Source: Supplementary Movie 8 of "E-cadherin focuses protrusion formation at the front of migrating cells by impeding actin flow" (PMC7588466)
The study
The authors film primordial germ cells (PGCs), which migrate singly using blebs, in living zebrafish embryos, and test what the cell-cell adhesion molecule E-cadherin does in this migration.

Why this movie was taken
To see how a polarised wild-type PGC behaves around contact with somatic cells depleted of E-cadherin. One blastomere of a 32-cell embryo was injected with fluorescent e-cadherin morpholino, giving a clone of green cells; the dark area is occupied by unlabelled wild-type somatic cells. Magenta is LifeAct-mCherry (actin) in PGCs; its brighter region marks the cell front. One PGC is the 'Cell of interest'; a yellow arrow appears when and where it touches green cells. Light-sheet imaging at 7-9 hours post fertilization, one frame per minute, z-step 2 µm; clock in minutes. The file contains title cards and a section labelled 'Non-processed video'; other sections may be processed views (exact layout unsure). Printed scale bar 8 µm in the non-processed section.

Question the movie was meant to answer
What happens, if anything, to the PGC's actin distribution, shape and direction of movement before and after it contacts the green cells?

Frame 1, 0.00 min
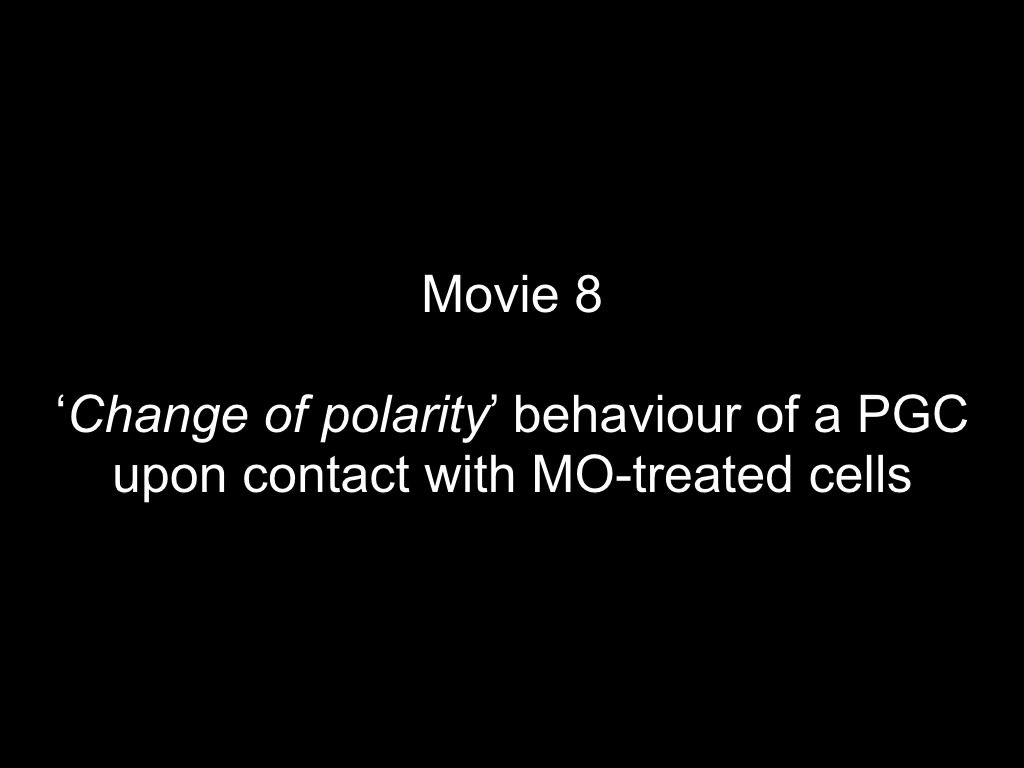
Primordial germ cells in the gastrulating zebrafish crawl singly between somatic cells, in other work guided by the chemokine Cxcl12a through its receptor Cxcr4b. A polarised PGC pushes forward with blebs: myosin contraction raises internal pressure, the membrane detaches from the cortex at the front, and cytoplasm flows in. Actin is enriched at that front, so LifeAct-mCherry reports where the cell's leading edge lies. E-cadherin binding to neighbouring cells is thought to serve this front in two ways: it couples retrograde cortical actin flow to the surroundings, giving traction, and it restrains that flow, which keeps the bleb-prone front narrow (PMC8260996, PMC9337749).

Here the PGC keeps its own E-cadherin, while the morpholino blocks its translation in one clone of somatic neighbours. The cell can therefore meet normal and adhesion-poor tissue in succession, which asks whether local loss of adhesive partners alters its front, shape or path. Altered stiffness, packing or cell sorting in the clone could also contribute.

No cell is visible yet, so the PGC's starting polarity and its distance from the clone are unknown. The title card names a "change of polarity" on contact with treated cells; that is the authors' classification, still to be tested against the actin signal.

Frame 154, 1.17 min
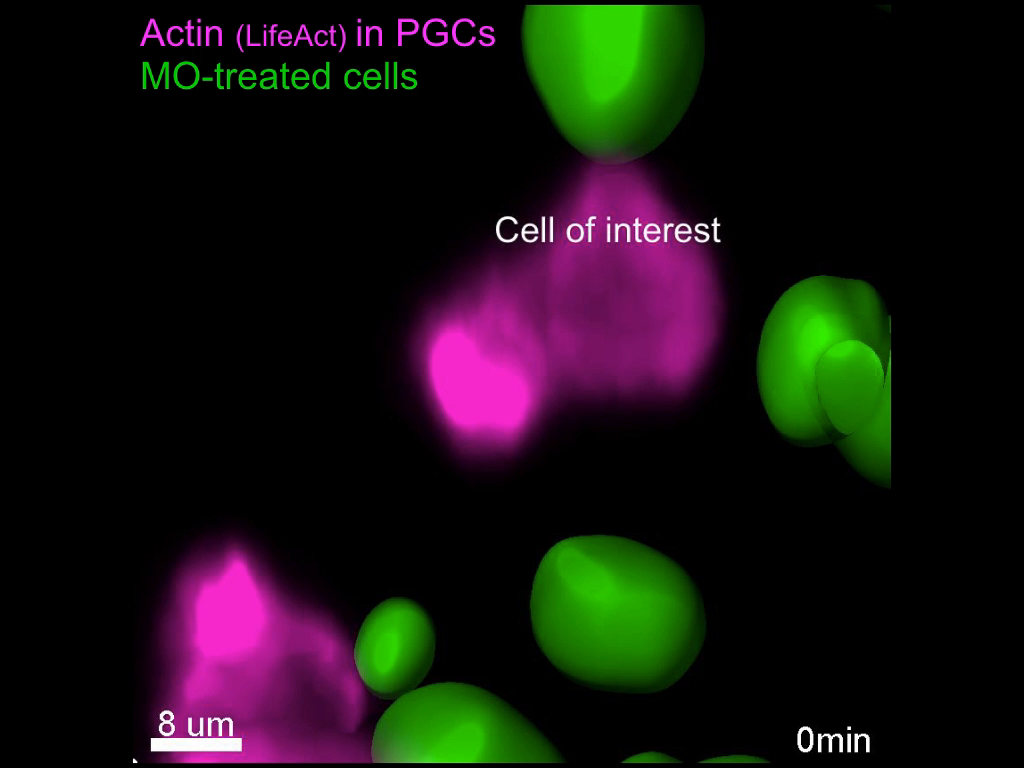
The cell of interest begins already polarised. LifeAct is concentrated in a lobe about 10 µm wide at one end, while the broader body behind it is much dimmer. This probably marks a front where actin is being assembled and blebs are favoured, with retrograde cortical flow that would need adhesive neighbours to give traction. I read lobe and body as one elongated cell, although two overlapping PGCs cannot be excluded.

The front faces what looks like empty space but is filled with unlabelled somatic cells that still make E-cadherin. The nearest depleted cells ahead lie roughly 10 µm off to its side. The opposite, tapering end seems to meet a depleted cell, but no contact arrow marks it, so this may only be overlap in depth. A second PGC nearby is also polarised, with its actin-rich end pointing roughly toward the first.

The movie's clock reads 0 min, so this is the baseline: polarity is visible, movement is not yet.

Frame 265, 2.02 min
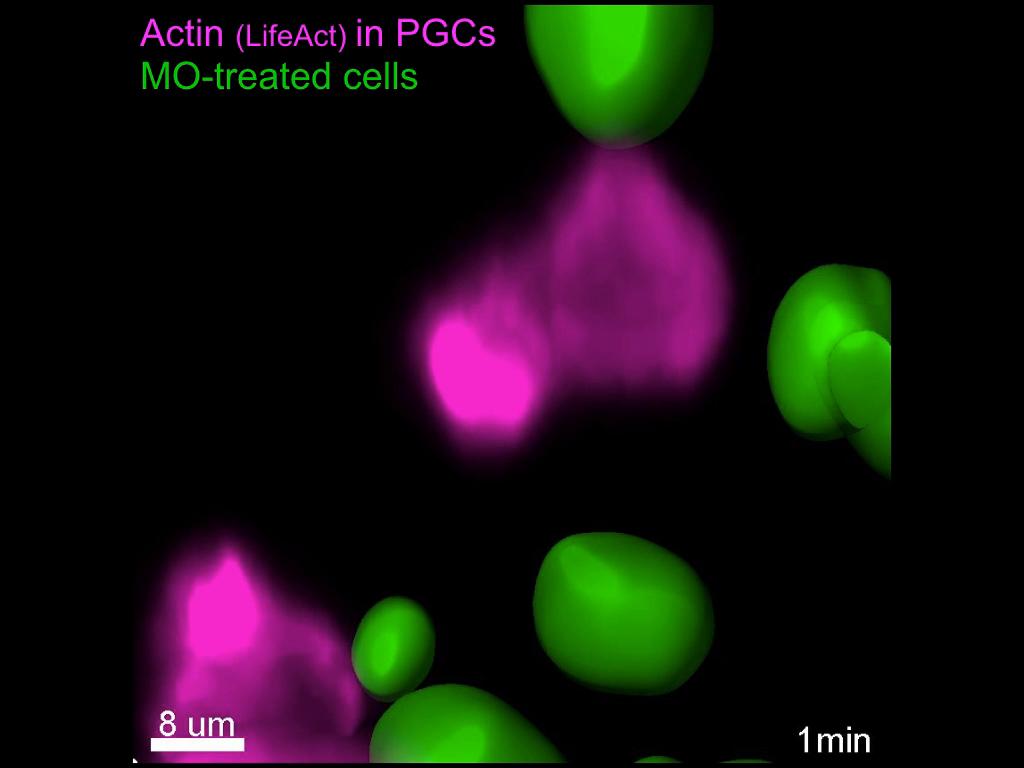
The PGC cannot be judged over this interval, because the view still shows the 0 min state although the movie's clock has moved to 1 min. LifeAct sits in the same lobe with the same fine texture, the dimmer body keeps its outline, and the PGCs and depleted cells shift only as the whole view enlarges with its scale bar.

The front is therefore still in E-cadherin-expressing tissue with its polarity intact, as at the baseline. The tapering end still borders the depleted cell without a contact arrow, so whether they touch remains open, and nothing here tests whether such a contact affects the front. This is not a migratory pause: PGCs elsewhere usually bleb and change shape within a minute or so, but no new time point has been shown.

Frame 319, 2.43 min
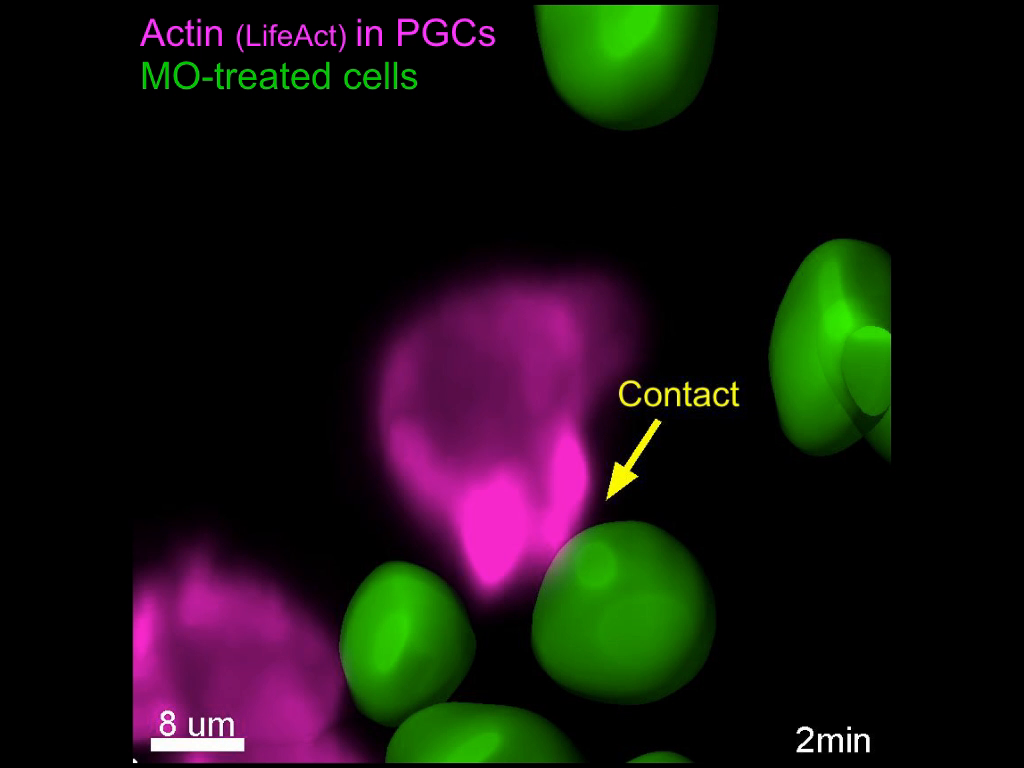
The PGC has advanced and brought its still actin-rich front against an E-cadherin-depleted cell. First the front extended about 7 µm and the dim body streamed past a narrow waist into the former lobe, while the tapering rear pulled about 8 µm away from the depleted cell behind it; a further step of about 5 µm left only a small dim remnant of the rear. This coordinated transfer supports my reading of one elongated cell, probably inflating forward while its rear contracts.

During the first step the LifeAct cap dispersed to a small focus at the tip, then actin gathered into two bright patches, one pointing between depleted cells and one along the flank beside the marked contact. The front had therefore turned toward the clone before contact, and the cap can disperse and re-form without it. Contact has not yet reversed polarity; the split front could be an early response or ordinary remodelling.

The second depleted cell beyond the tip comes more fully into view and is now only 1-2 µm from the PGC, compared with about 7 µm one step earlier. The neighbouring PGC's actin leaves the side facing this one and brightens toward the edge of the view, so it has probably moved rather than been lost.

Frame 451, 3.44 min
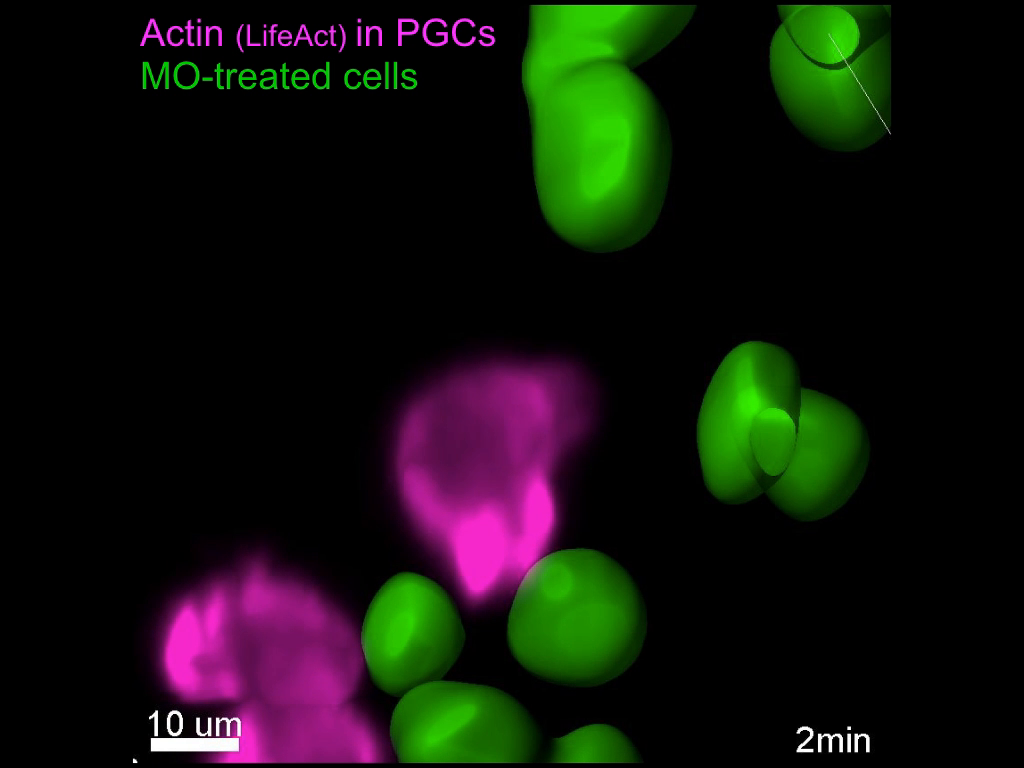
The PGC does not remodel over this interval: the movie's clock stays at 2 min while the view widens, and the cell remains about 22 µm wide by the changing scale bar. LifeAct stays in the same two frontal patches, the dim rear remnant persists, and the flank still abuts the depleted cell. Losing the contact arrow is therefore not a loss of contact, and a stable polarity after contact cannot be inferred either.

The wider view shows the front at the mouth of a roughly 5 µm gap between two depleted cells, while much of the body and rear borders unlabelled, E-cadherin-expressing tissue. The PGC probably still has adhesive partners along its sides even as its front meets poor ones.

The neighbouring PGC's bright actin is now fully in view on its far side, which confirms that its actin was redistributed. What looks like another PGC lies against it.

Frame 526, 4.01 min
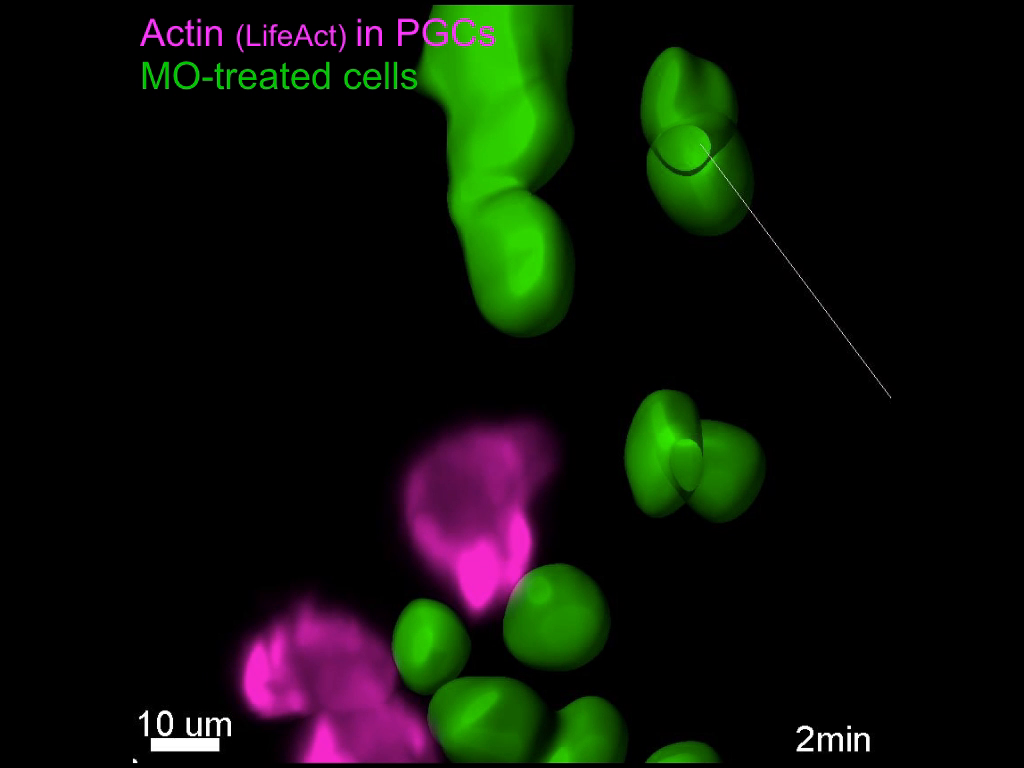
The PGC still shows no remodelling. The movie's clock stays at 2 min, and by the shrinking scale bar the cell remains about 22 µm across, with the same two frontal LifeAct patches, dim rear remnant and contact with the depleted cell. PGCs and depleted cells swing together by several degrees as the view turns, so the front has not reoriented and the clone has not drifted. The interval therefore says nothing about how polarity responds to contact.

The wider view shows what lies ahead. More E-cadherin-depleted cells sit about 10 µm beyond the gap and further to its side, while other depleted cells lie in scattered groups among unlabelled tissue. Continued advance would probably bring the front among several poor adhesive partners, but this mosaic also leaves E-cadherin-expressing cells available for traction.

The cell beside the neighbouring PGC now shows its own bright actin patch near their border, supporting my reading of it as a separate PGC.

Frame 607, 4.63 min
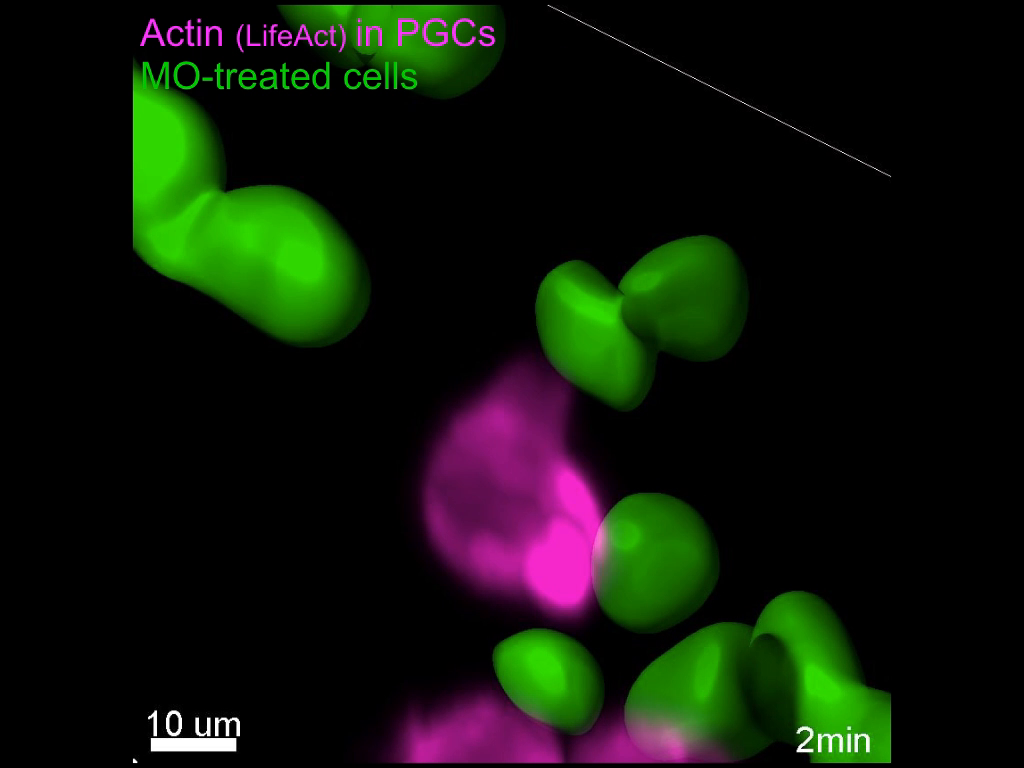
The PGC is the same cell at the same moment, turned in depth: the movie's clock stays at 2 min, and the PGCs and depleted cells shift together without remodelling of their own. The interval therefore cannot show whether contact changes polarity, but the new angle clarifies who touches whom.

The PGC's actin-rich front still abuts the same depleted cell after this large rotation, which makes a real contact more likely than overlap in depth. Both LifeAct patches now lie on the side facing that cell. This refines my earlier reading that one patch pointed into the gap: actin is still enriched near the adhesion-poor neighbour and has not moved to the opposite end.

By contrast, the dim rear remnant now seems to meet a pair of depleted cells, yet the previous view separated them by about 10 µm, so that contact is only apparent. Any early effect of lost E-cadherin should therefore be sought mainly at the front.

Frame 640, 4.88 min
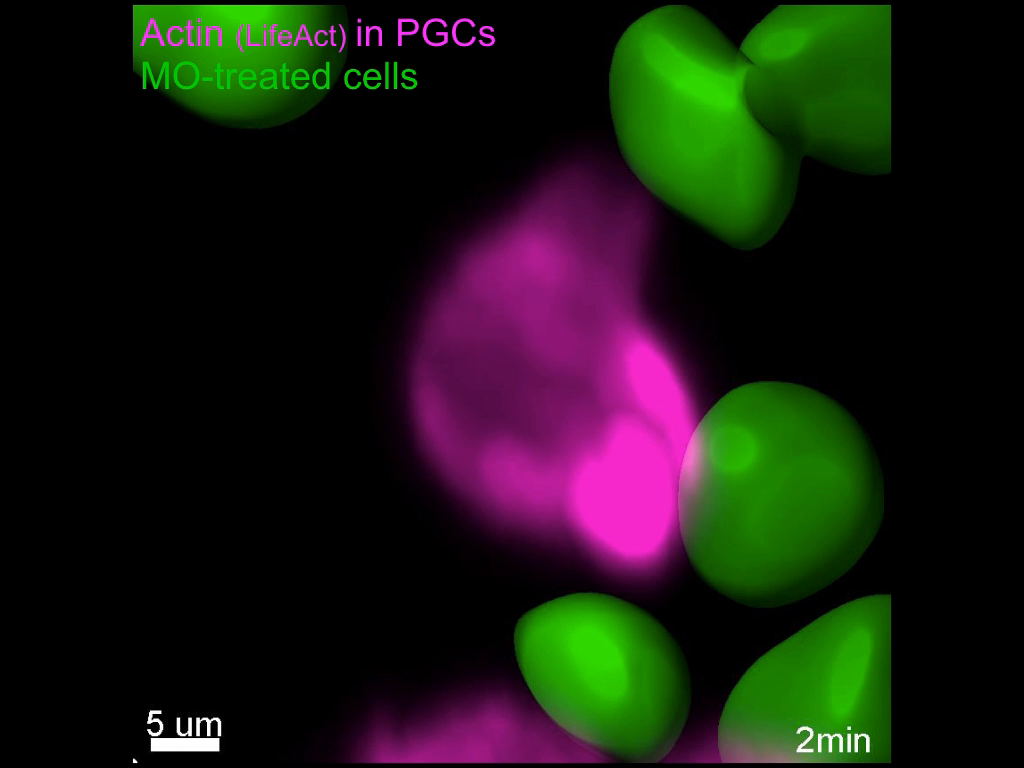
The PGC is still held at 2 min on the movie's clock. It measures roughly 30 by 21 µm by the shrinking scale bar, as before, so the approaching view adds anatomy but no evidence of a response to contact.

Its actin is organised as a compact mass about 8-10 µm across at the tip and a narrower strip along the flank, which the depleted cell partly overlies. A dim seam separates them, so the PGC probably has two actin-rich domains rather than one continuous cap. The strip could be cortex at the contact, while the tip mass may be the more active front, but a still view cannot show which is assembling actin or blebbing. The dim interior has a slightly brighter margin, consistent with a thin actin cortex around the rest of the body.

Actin therefore remains enriched beside an E-cadherin-poor neighbour at this moment. Because the depleted cell is drawn as a computed surface, the exact area of membrane contact remains uncertain.

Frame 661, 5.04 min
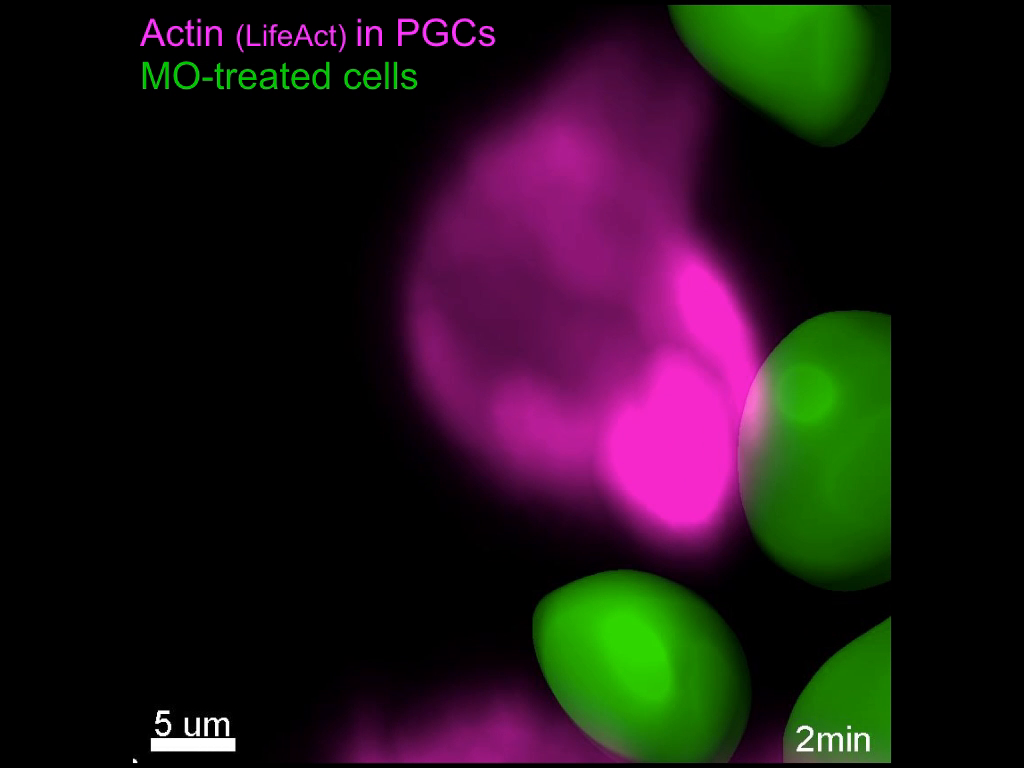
The PGC does not change: the movie's clock still reads 2 min, and the cell and both LifeAct domains grow only as much as the scale bar does, leaving the body about 21 µm wide and the tip mass about 8 µm. No actin turnover, blebbing or turning can be read from this interval.

The closer view does add one detail of the front. A weaker actin patch sits beside the tip mass, on the flank facing unlabelled, E-cadherin-expressing tissue, so actin enrichment is strongly biased toward the depleted neighbour but not wholly confined there. It may be ordinary cortex or a remnant of the earlier cap. The two strong domains look uniformly bright, probably because the display is saturated, so their relative actin content cannot be ranked.

The tip also lies only 2-3 µm, in projection, from a second depleted cell, so a small further advance could bring another poor adhesive partner against the front.

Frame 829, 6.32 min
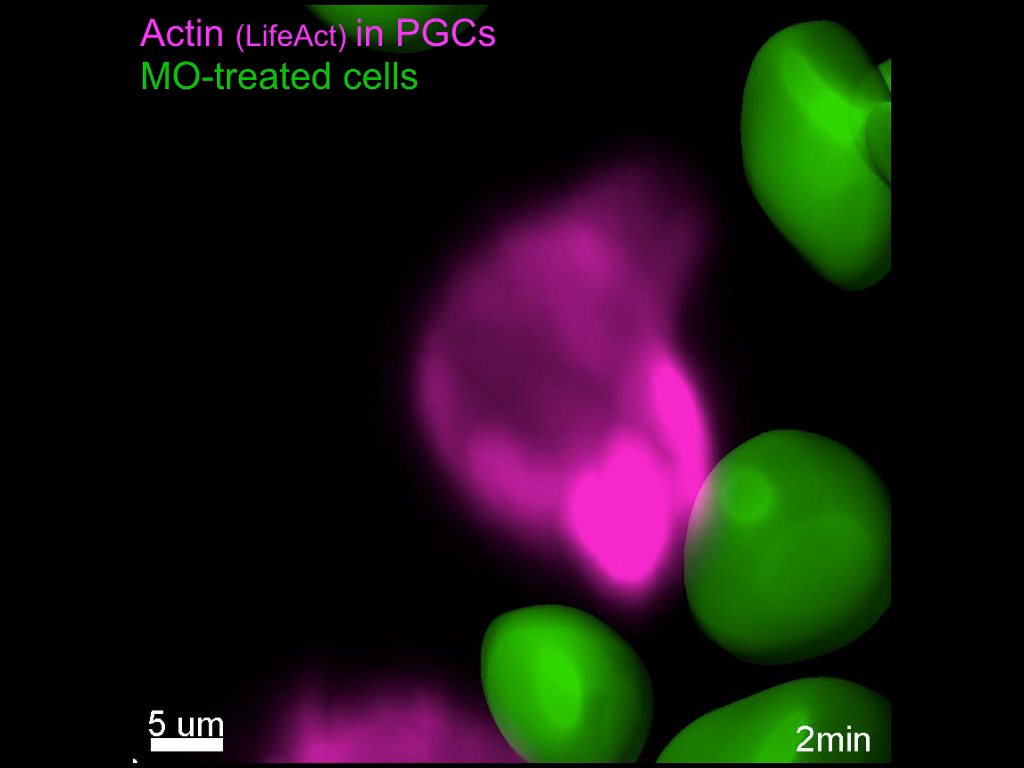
The PGC does not visibly remodel. The movie's clock is still at 2 min, and after a closer look and withdrawal, with some turning of the view, the body remains about 20-21 µm wide and the tip mass about 7-8 µm by the scale bar. No blebbing, actin turnover or change of direction can be read here.

The turned view refines where the E-cadherin-depleted neighbour meets the front. The lower end of the flank actin strip still reaches and partly underlies that cell, while a narrow gap of about 1 µm now separates it from the tip mass. The contact is therefore probably made mainly by the flank cortex, with the tip mass beside it rather than pressed against it. If so, the tip could still gain traction from unlabelled, E-cadherin-expressing cells.

The dim rear now stands clear of the nearest depleted cell behind it, supporting my reading that its earlier contact was only apparent.

